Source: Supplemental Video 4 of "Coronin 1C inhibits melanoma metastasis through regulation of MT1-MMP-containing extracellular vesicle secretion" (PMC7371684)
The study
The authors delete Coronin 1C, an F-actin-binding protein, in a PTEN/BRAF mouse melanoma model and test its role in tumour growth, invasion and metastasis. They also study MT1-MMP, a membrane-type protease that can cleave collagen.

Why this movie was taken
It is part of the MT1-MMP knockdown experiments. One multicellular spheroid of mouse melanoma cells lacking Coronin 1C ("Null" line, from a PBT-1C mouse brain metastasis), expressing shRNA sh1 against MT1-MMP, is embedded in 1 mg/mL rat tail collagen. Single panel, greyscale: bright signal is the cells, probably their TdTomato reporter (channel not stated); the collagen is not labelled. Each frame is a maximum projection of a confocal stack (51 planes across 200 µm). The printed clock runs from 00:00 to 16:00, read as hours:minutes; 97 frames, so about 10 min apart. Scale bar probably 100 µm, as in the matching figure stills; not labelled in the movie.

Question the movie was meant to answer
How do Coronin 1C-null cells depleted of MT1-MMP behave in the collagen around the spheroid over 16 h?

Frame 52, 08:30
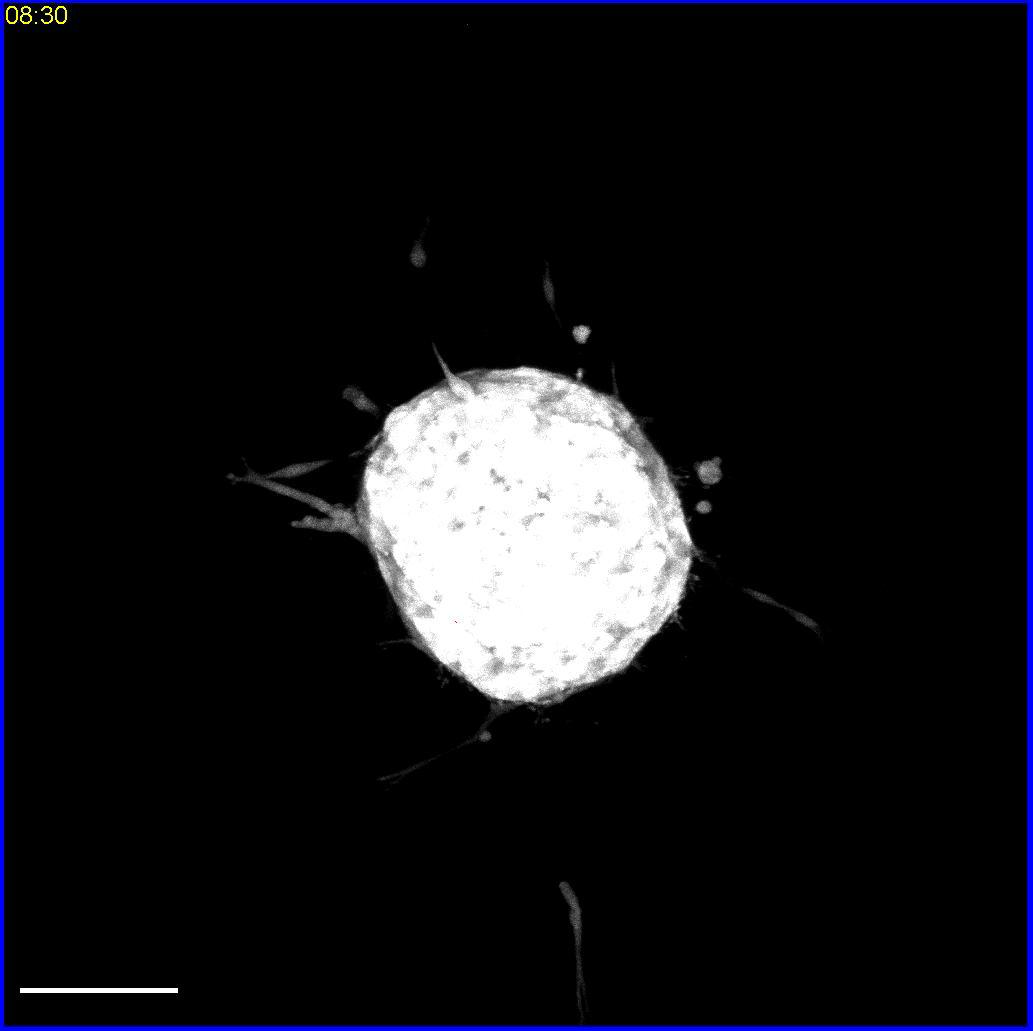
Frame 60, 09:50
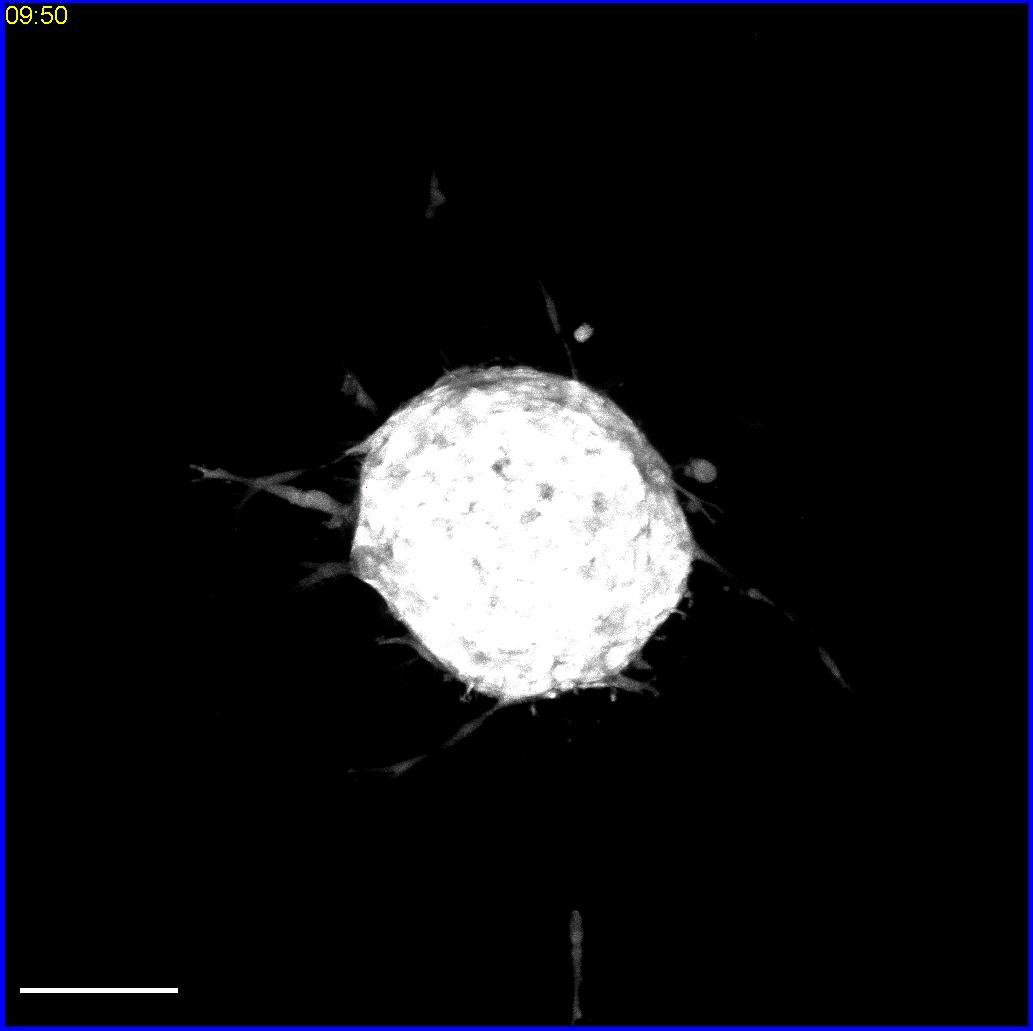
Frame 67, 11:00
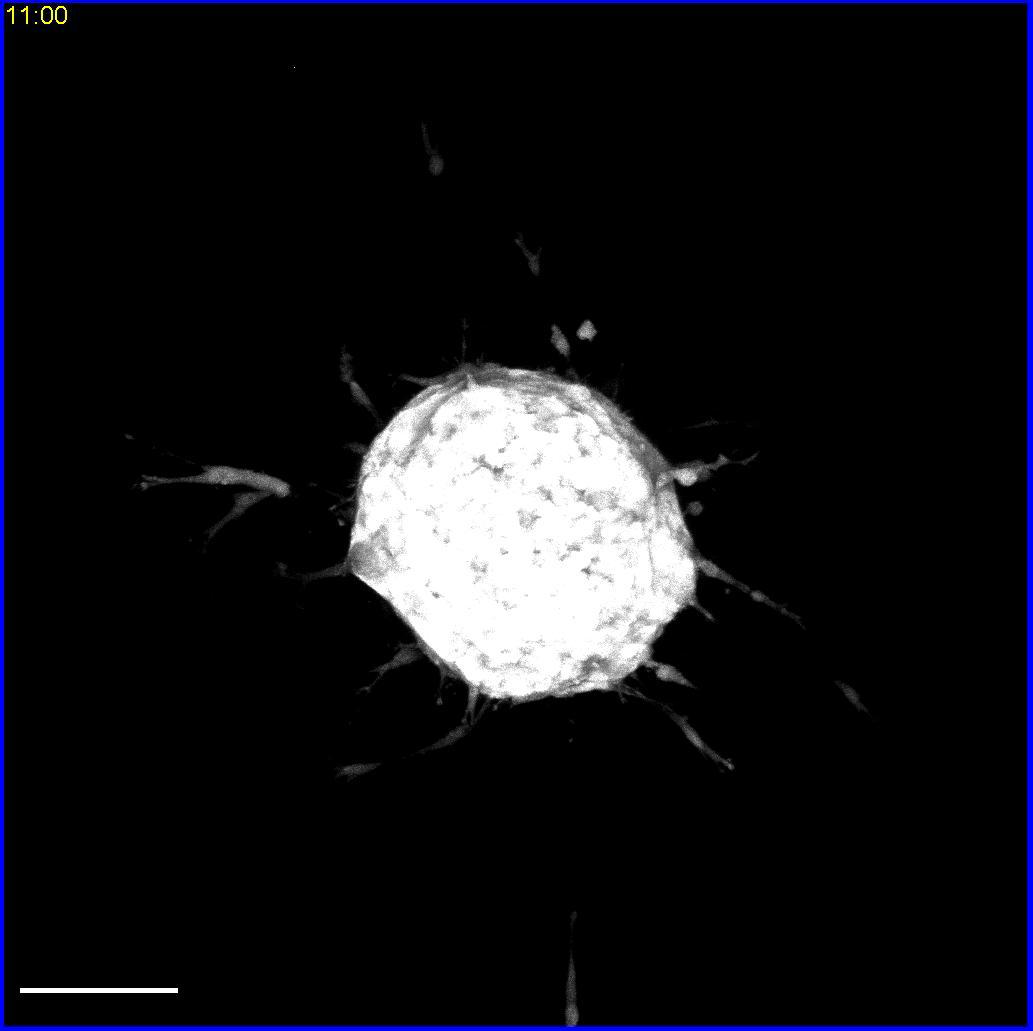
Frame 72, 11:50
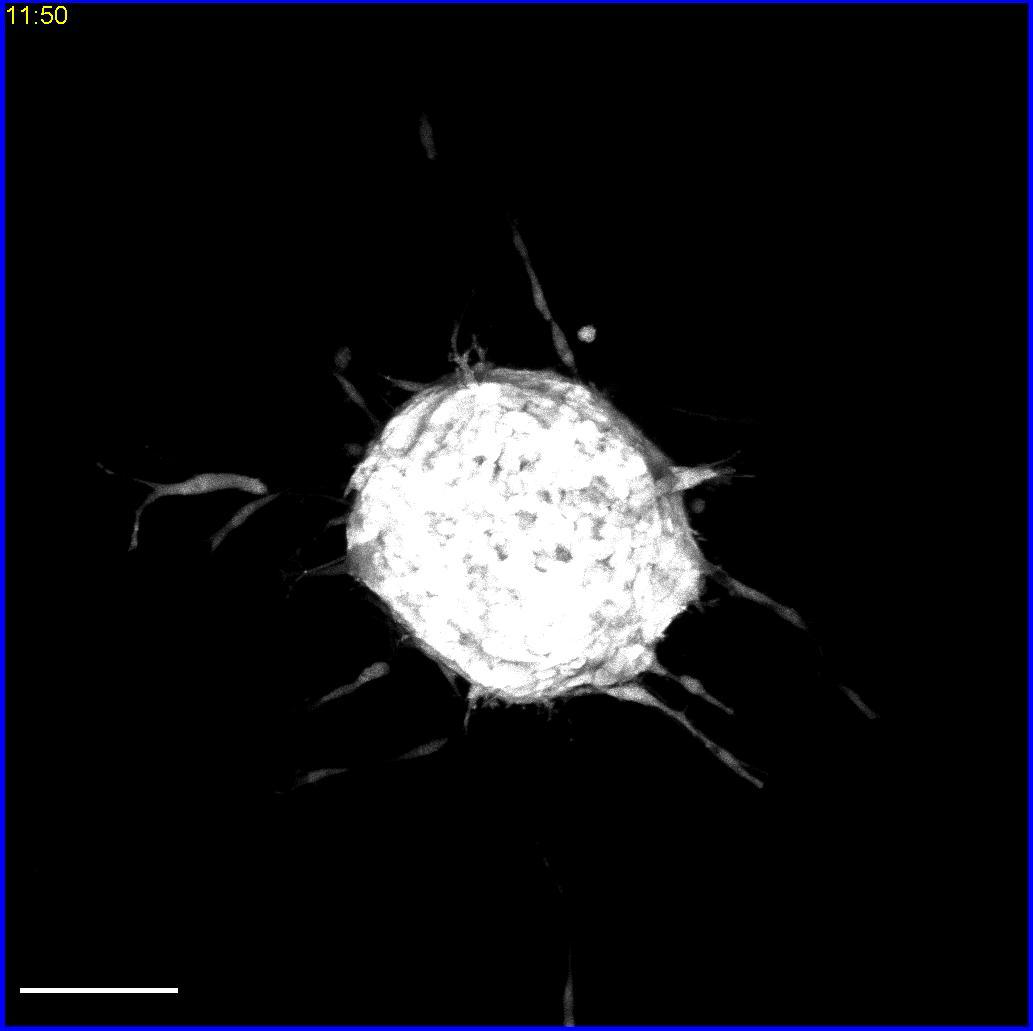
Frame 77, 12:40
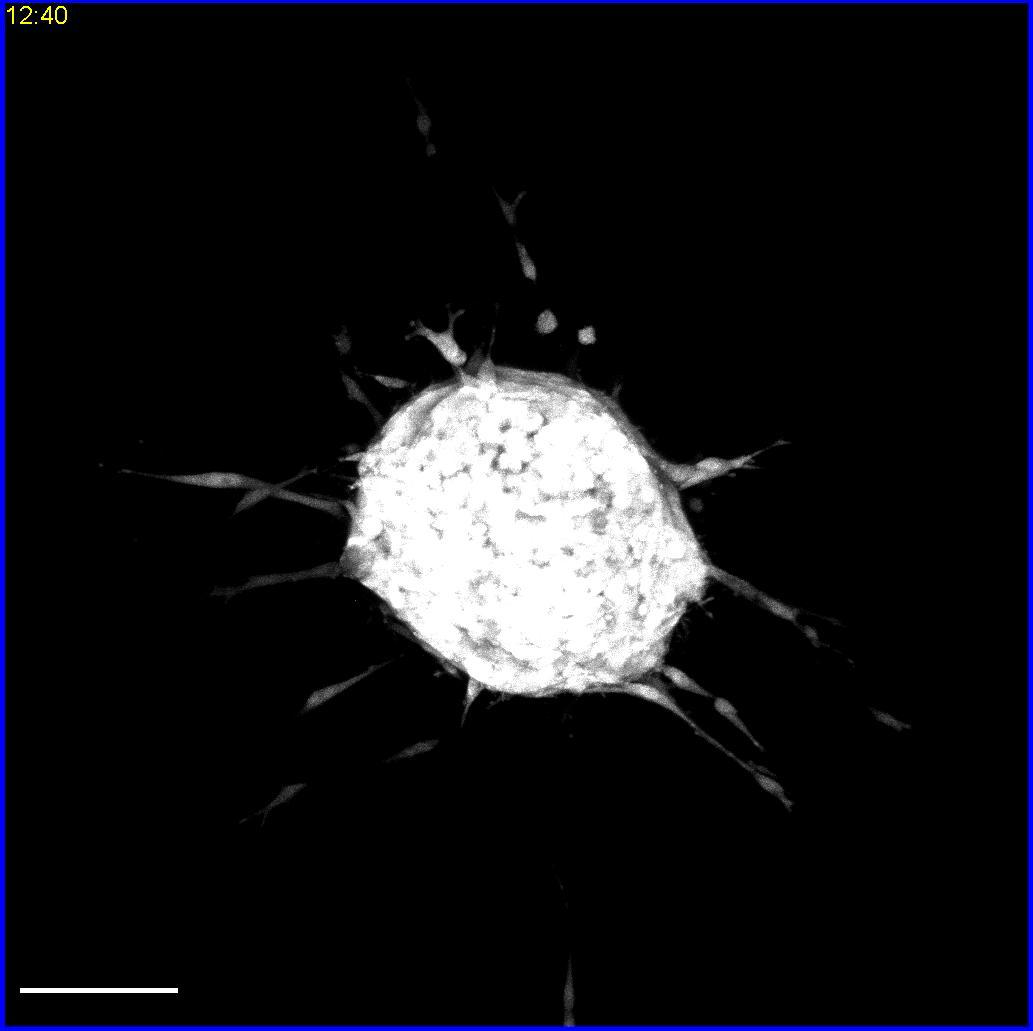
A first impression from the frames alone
New processes from the margin repeatedly reach the rear of a cell already outside, and bodies then follow. Margin processes meet or approach the rear of an earlier escapee on the lower flank (about 07:30-08:20), right flank (about 08:10-09:10) and near the top (from 09:50). A body later follows in at least the lower and top cases. Repetition at separate sites suggests a real follow-the-leader rule rather than chance. With MT1-MMP knocked down it is unclear whether the shared cue is proteolytic widening, fibre alignment or a thread left by the leader. The right-flank process starts about 15 µm from the old exit, which argues against simple re-entry of the same hole.

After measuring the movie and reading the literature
Melanoma cells leave the spheroid behind earlier cells
At three sites on one mouse melanoma spheroid a thin process from the edge reached the back of a cell already outside, and at two of them a new cell body clearly followed in line, but the movies do not show a rule beyond ordinary streaming or shared exit spots.

The test that a follow-the-leader rule most needs, a chance test that excludes bodies lying beside the margin, was not completed, and contacts cannot be checked for depth. What follows is therefore a description of events in one spheroid, with an unsettled rule.

At 3 of 3 named sites a process from the margin meets or nears the rear of a cell already outside; at 2 of 3 a new body clearly follows. On the lower flank a cell sits about 15 µm from the margin for hours. A process reaches its rear at f46-52 and by f55-59 two bodies share one strand. At the top a process reaches an outside cell at f60-64, a body follows by f66-68, and three bodies form a chain at f70-72; the rearmost later rounds up and nearly stops. On the right a detached pair is approached by a process rooted about 18 µm from the old link, but a new body cannot be told from the pair's own second cell. The lower-right strand shows a further file of bodies. The lower leader was never seen leaving the margin.

The chance evidence is mixed. Of 44 new processes, 19 (43%) arose with an outside cell within 8 degrees, against 25% by rotation (p=0.003). But at least 6 of the 19 involve rounded bodies beside the margin, 25 of 44 had no outside cell nearby, a 7 µm threshold gives p=0.084, and restriction to motile or elongated cells gives p=0.142. Arrivals on used angles give p=0.023 in one shell and 0.132 in another. Rotation cannot separate following from fixed exit spots.

In the other movies the sequence is seen once by eye, in Rescue cells without shRNA (Video 2), while the test over that movie is null (p=0.271, 0.157). Video 3 is null, Video 5 is significant at one of two thresholds, and its arrivals are null. Video 1 is too crowded. Nothing ties the behaviour to MT1-MMP loss.

Ordinary streaming along collagen altered by earlier cells fits best; independent use of weak spots is a close rival. Collagen, depth and proteolysis are not visible, so the cue is untested. In the source paper, Figs 3 and 7 and the supplement text report reduced invasion and velocity only. Followers filling tracks, and guided melanoma invasion under MMP inhibition, are already described (PMC10753497).

One caution: Video 4, titled sh1, appears in the Fig 7e row labelled sh2, and the reverse for Video 5, so which MT1-MMP shRNA this movie shows is uncertain.

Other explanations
1. Fixed exit hot spots (collagen gaps, radial fibres, loose margin regions) used independently by successive cells: about 35%. For: a few persistent angles in the kymographs; a rotation null cannot separate hot spots from following; 25 of 44 new processes had no outside cell nearby. Against: the right-flank root moved about 18 µm yet reached the same strand, one event only.
2. Specific attraction to the leader's rear or its thread: about 10%. For: process-before-body order at 2 of 3 sites; thin thread on the left (f66-74). Against: no robust excess of targeting; no cue imaged.
3. Projection overlap: possible for any single contact, no depth available; less likely for strands that stay in line and bend together.
4. Flicker of a body's own link to the margin at threshold: likely for at least 6 of 19 test hits; unlikely for the lower event, where the process thickens from the margin outward.
5. Residual protease (incomplete knockdown, other MMPs): compatible with the best explanation, untested.

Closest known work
Nearest opened: PMC10753497, MV3 melanoma spheroids in a collagen interface. Its introduction states that MMP-made tracks guide cells, widen and become filled by follower cells (citing Gaggioli 2007, Ilina 2020, Wolf 2007), and it shows guided invasion persisting under a broad MMP inhibitor. Same: melanoma spheroid, collagen, following with and without proteolysis. Differs: engineered clefts, 24-48 h. What is left as new: only the order process, contact with the leader's rear, body, at 2 of 3 sites in one spheroid.
PMC12369984 (opened): breast-cancer cells leaving spheroids in collagen; filopodial cells lead the front. Same assay and leader idea; no path following in the passages read.
PMC4589685, PMC8887745, PMC5206731 (abstract openings only): fibre alignment and protrusion/MT1-MMP use; radial fibres favour spheroid invasion; invading spheroids remodel fibres.
PMC7854660 (opening only): collective invasion and collagen deformation. Not opened.

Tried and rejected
Not completed: a stricter test discarding bodies within 10-14 µm of the margin crashed with the call budget nearly used, so no result. Cannot be run on these data: depth check of contacts, collagen state, leader ablation, fixed hot spots versus following. First onset test with automatic motile/stationary classes put the lower leader and rounded bodies that later migrated in the stationary class; replaced by removing one truly immobile body. The first kymograph used a wrong scale for the main movie; redone. The first colour projection was blank; redone. Knockdown-specific behaviour is not supported: a similar case is in Rescue. Re-entry of exactly the same hole is disfavoured for the right flank only.

